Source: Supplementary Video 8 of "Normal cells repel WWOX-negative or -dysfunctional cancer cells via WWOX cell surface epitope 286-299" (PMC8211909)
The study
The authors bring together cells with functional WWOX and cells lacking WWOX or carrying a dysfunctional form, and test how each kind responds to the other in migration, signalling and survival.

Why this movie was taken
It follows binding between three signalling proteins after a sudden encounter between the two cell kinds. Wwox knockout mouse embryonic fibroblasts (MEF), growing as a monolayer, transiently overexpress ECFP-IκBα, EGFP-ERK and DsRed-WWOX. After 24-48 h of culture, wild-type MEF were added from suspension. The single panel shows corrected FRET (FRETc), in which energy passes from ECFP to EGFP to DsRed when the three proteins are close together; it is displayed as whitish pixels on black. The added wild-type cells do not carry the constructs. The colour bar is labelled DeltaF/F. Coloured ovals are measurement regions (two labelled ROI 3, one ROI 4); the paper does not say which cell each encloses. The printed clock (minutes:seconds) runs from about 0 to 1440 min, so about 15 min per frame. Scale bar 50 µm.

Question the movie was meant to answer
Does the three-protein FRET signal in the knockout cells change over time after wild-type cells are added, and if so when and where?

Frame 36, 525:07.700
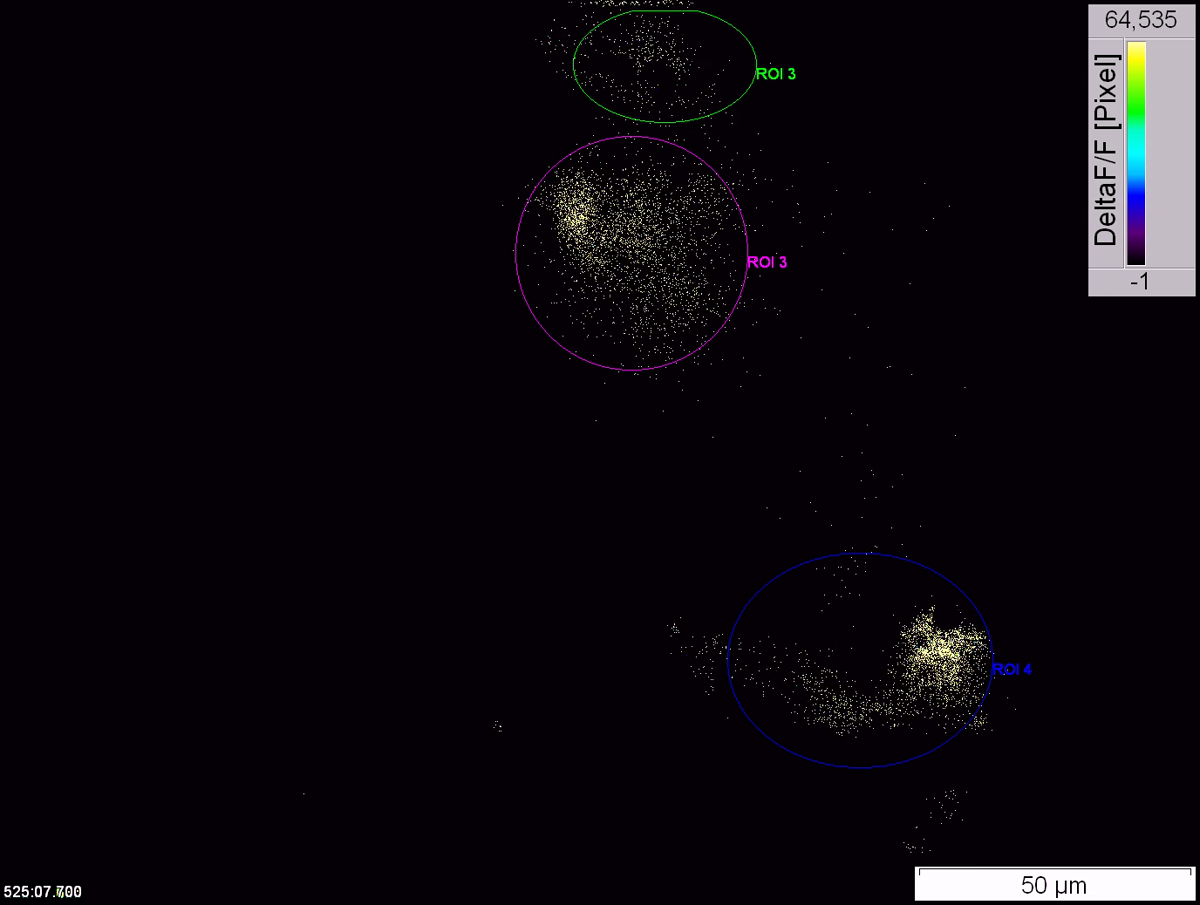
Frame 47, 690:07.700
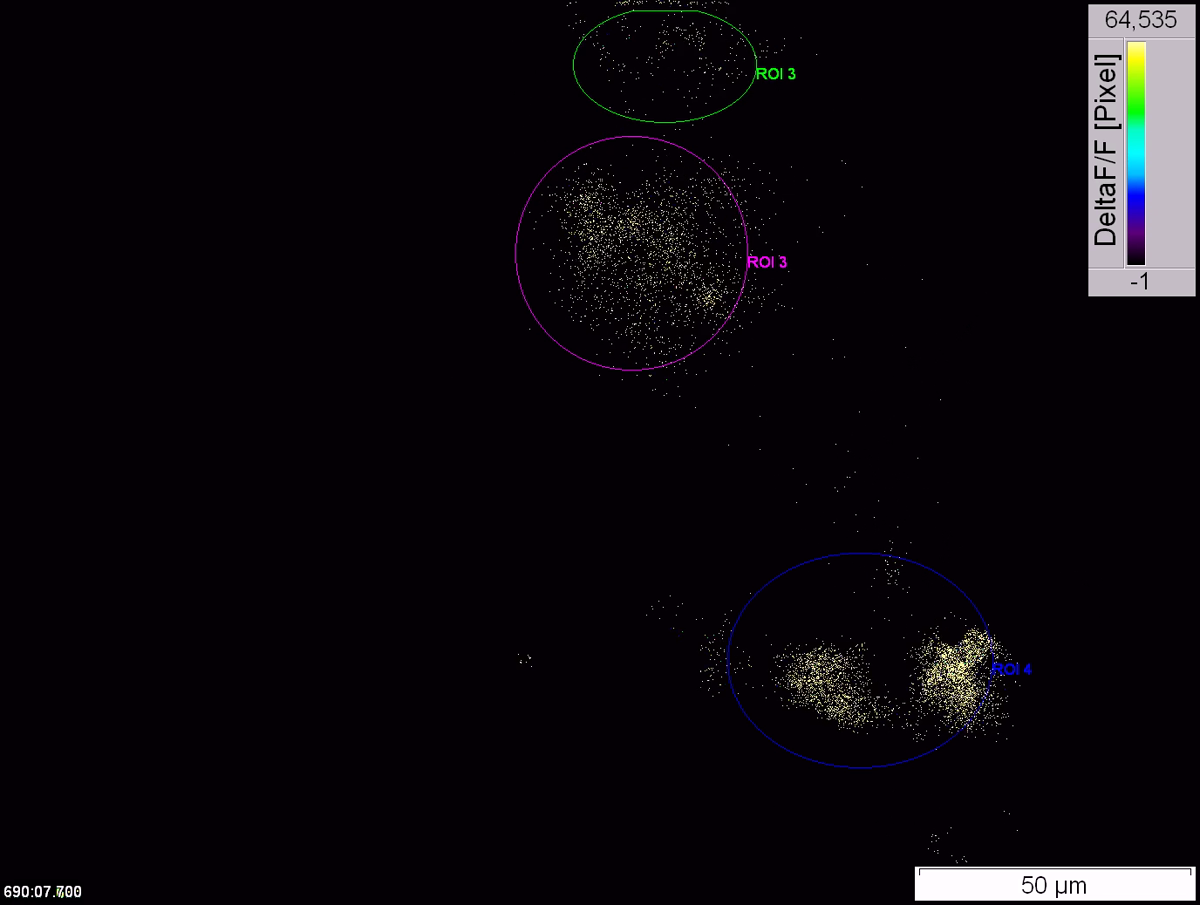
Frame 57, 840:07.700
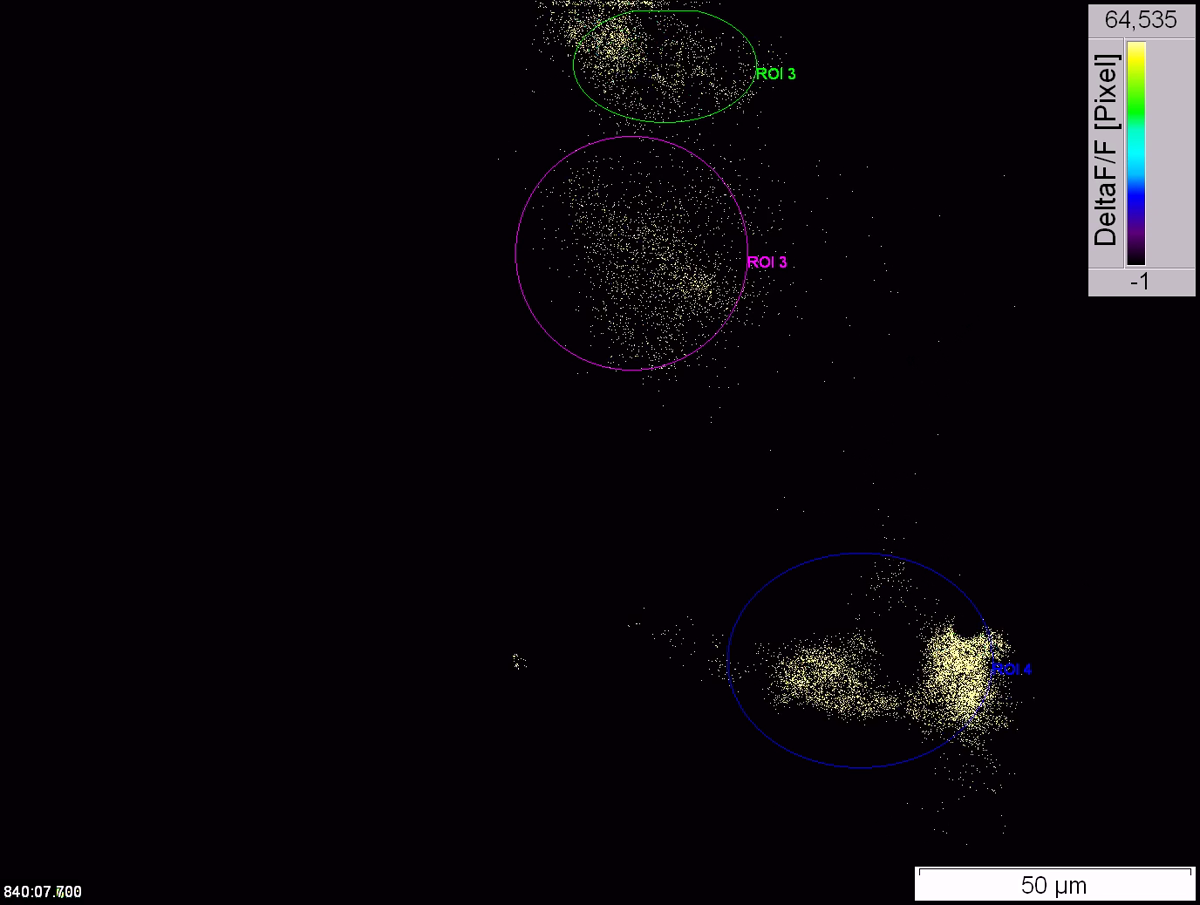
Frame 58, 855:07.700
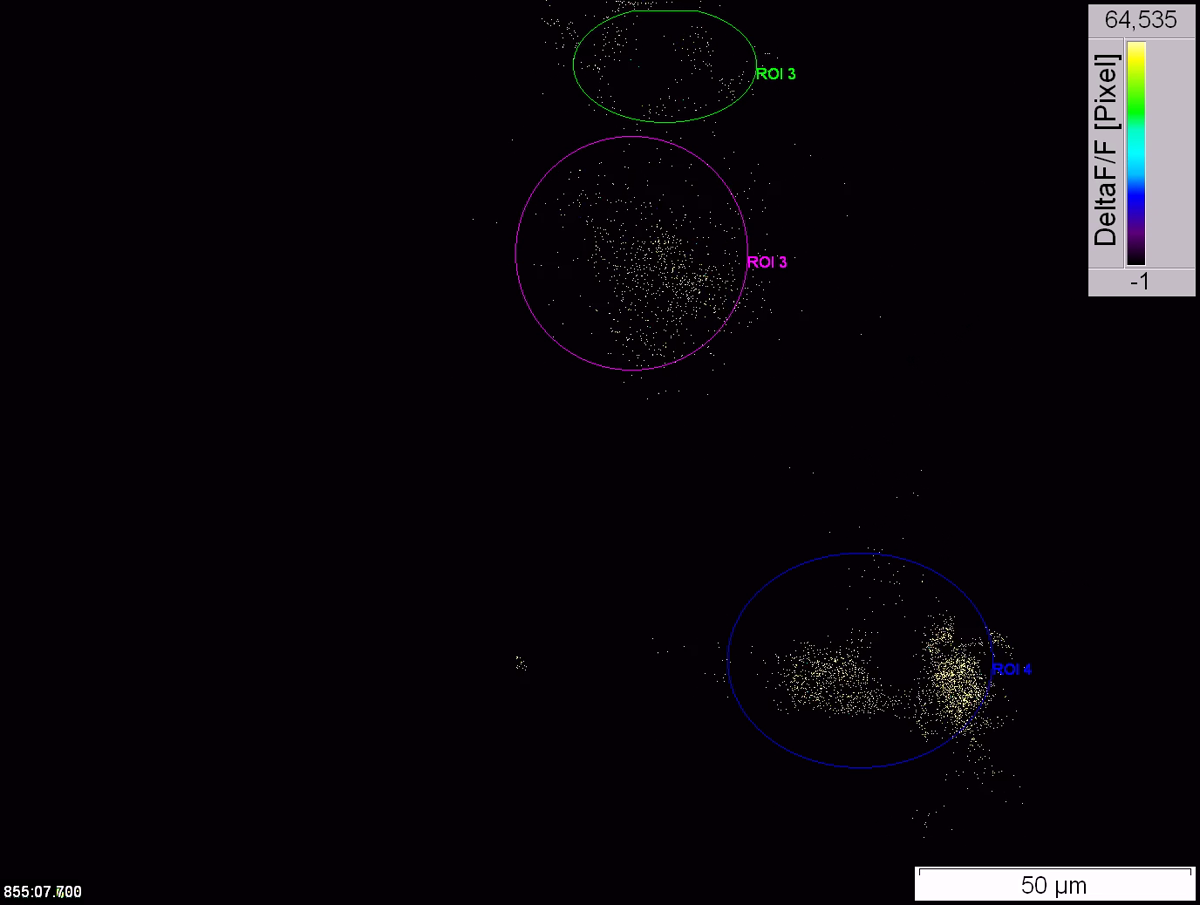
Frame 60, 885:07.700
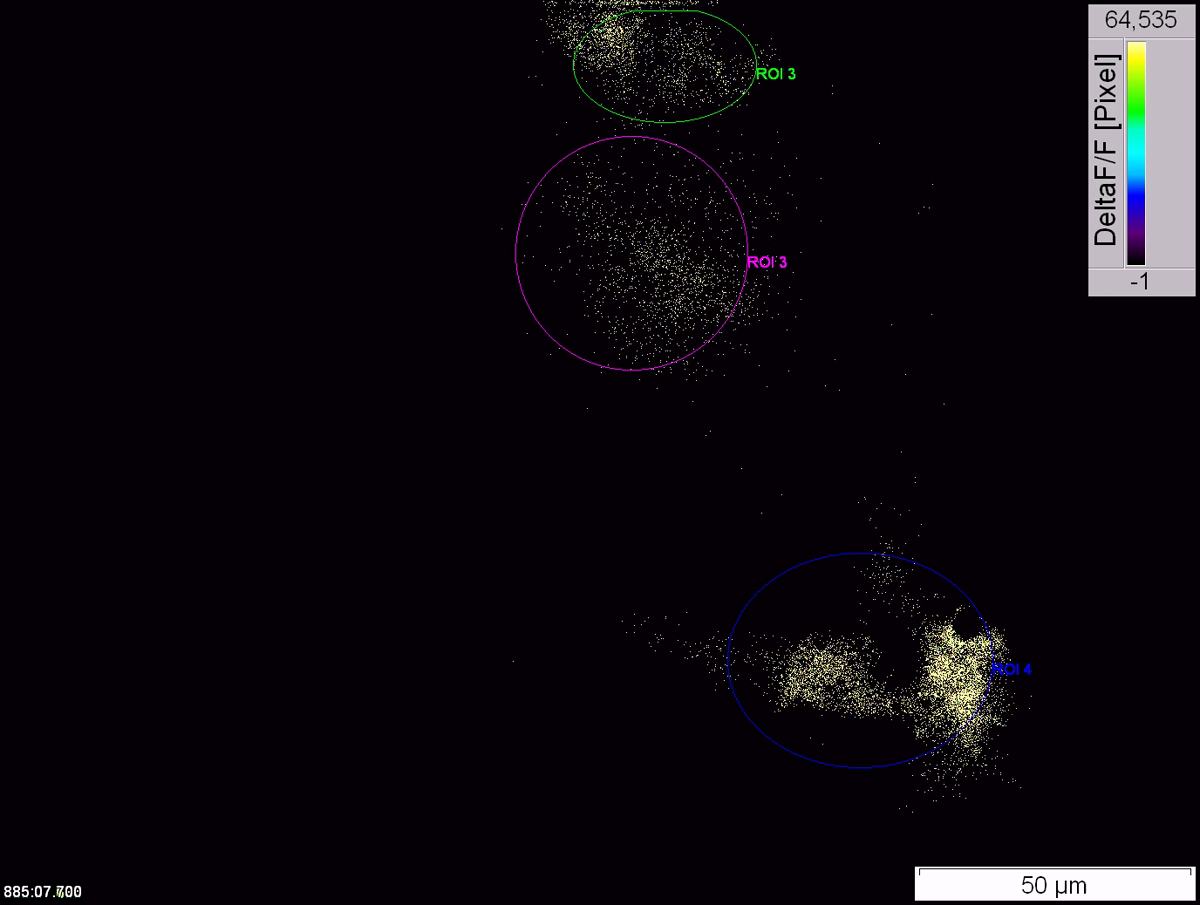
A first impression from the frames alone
The strongest IκBα-ERK-WWOX proximity arises in contracted, granular cells, one of them blebbed. Frames: the densest FRETc of the movie develops in two compact bodies in ROI 4, while the spread cell in the larger ROI 3 stays diffuse. Notes from Video 9: both bodies are contracted and granular, and the right-hand one is rounded and blebbed. Knowledge: such shapes are common in stressed or dying cells, whereas the complex is proposed to signal survival. Inference: proximity may accompany cytoskeletal contraction or cell stress rather than recognition or survival. Crowding, cytoplasmic thickness, continued expression or autofluorescence could contribute.

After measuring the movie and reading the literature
Brightest binding signal sits in contracted cells
The brightest three-protein signal does lie in two contracted cells, and 3 of the 6 abrupt shape changes checked in signal-bearing cells came with a signal jump (the clearest in one wild-type control cell), but three did not, so contraction is at most a frequent companion and the cause is untested.

The observation holds; the proposed link is weaker than it first looks. The needed tests (lifetime FRET, donor and acceptor channels, viability, volume, contraction without added cells) cannot be run on these rendered movies.

Overlaying Video 8 on its transmitted-light partner places the densest FRETc of ROI 4 in two cells: a compact, granular, blebbed one on the right and an elongated, tightened, granular one on the left. The spread ROI 3 cell stays diffuse.

The right cell begins spread and adherent, rounds by pictures 22-26, blebs, moves, and is compacted against its neighbour at picture 31. Between pictures 30 and 32 its area falls to 0.71-fold while FRETc, relative to the ROI 3 cell, rises 4.4-fold. The left cell rises almost two-fold at pictures 42-43 as it tightens. In the reciprocal control, one wild-type cell carrying the constructs contracts at picture 35 and its FRETc doubles in the same 15 minutes, the largest step in that movie. Thus a jump does not require the knockout genotype, in one cell.

Three other shape changes speak against a simple link. The right cell's own first rounding left FRETc low. A faintly positive lower cell rounded over pictures 43-55 without any rise. The control cell's later collapse brought a fall. The count is 3 of 6. Read the other way, only 3 of 13 large rises match a noticed shape change; several of the rest are movie-wide surges or low-signal noise. Events were judged by eye, not blind.

Regions flicker together, the first onset at frame 4 is shared with the control movie, and the paper's plotted spikes near 18 and 24 h are movie-wide surges. Granular cells on the left of Video 8 are almost dark, against autofluorescence there; but in Video 12 a blebbed cell starred as dying shows some late red. The control patch later flattens with signal retained, against death and reversible crowding, if it is the same cell.

The paper shows these cells in Fig. 2b and Supplementary Fig. 6b as signalling knockout cells, without remarking on their shape in the passages read. The control cell's jump is not visible in its averaged plot. The same group has linked another WWOX complex to blebbing without death. What is left is a small new case of that kind: three cells, cause unknown, with condensation raising displayed FRETc as the likeliest reading.

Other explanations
1) Recognition-triggered signalling (authors), about 20%. For: FRETc grows after wild-type cells are added; three of four FRETc-free or low shape events above show contraction is not sufficient in itself; right-body jump coincides with docking. Against: the docking partner is itself FRETc-positive, probably another knockout cell; the wild-type control cell jumps too; no no-encounter movie in the list. 2) Imaging effect local to one cell (focus, height) or chance in a noisy trace, about 25%. For: shared flicker, 10 of 13 rises without a matching shape change, right step only about 3 SD. Against: the right and control rises are sustained. 3) Autofluorescence of dying cells, about 5%. Against: left-hand granular cells in Video 8/9 give at most 3.8 units against 100-900. For: in Video 12 late, a blebbed cell starred as dying L929S shows some red, so the exclusion holds for Video 8, not for Video 12; my zero-red box did not cover that object fully. 4) Cell death as cause, about 5%: possible for the right body, but the control patch flattens again; no viability marker. 5) Continuing expression: fits slow growth, not 2-4-fold steps in 15-30 min.

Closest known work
Nearest: PMC5864757 (opened), same group and method: Smad4/WWOX/p53 FRET accumulation correlates with membrane blebbing without death; IkBa/ERK/WWOX FRET rises after ionophore/phorbol ester without death. Left as new: IkBa/ERK/WWOX FRETc coinciding with contraction in three cells, one of them the wild-type control. PMC5386674 (opened): primary data for the blebbing and bubbling-death links; hyaluronan does not induce IkBa/ERK/WWOX. PMC6529460 (opened): nothing relevant found. Abstracts only: PMC2561063, ROCK1-LIMK2 FRET in spread, not blebbing, cells; PMC9941493, autofluorescence can hamper 3-cube FRET.

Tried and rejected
Contraction as sufficient trigger: rejected, 3 of 6 shape changes gave no rise. Shape change behind every FRETc rise: rejected, 3 of 13. Right body as an added round wild-type cell: not supported, traced to a spread adherent cell. Raw intensity course: replaced by ratios because of shared flicker. The apparent rise around the lower cell at pictures 57-67 looks like FRETc-positive material reaching down from the right body, by eye. Weak points: masks cut by the frame edge at pictures 22-25 and touching the neighbour from 31; fixed left/right boxes; control identity after picture 44; shape changes scored by eye and not blind, with events chosen partly from the FRETc trace.

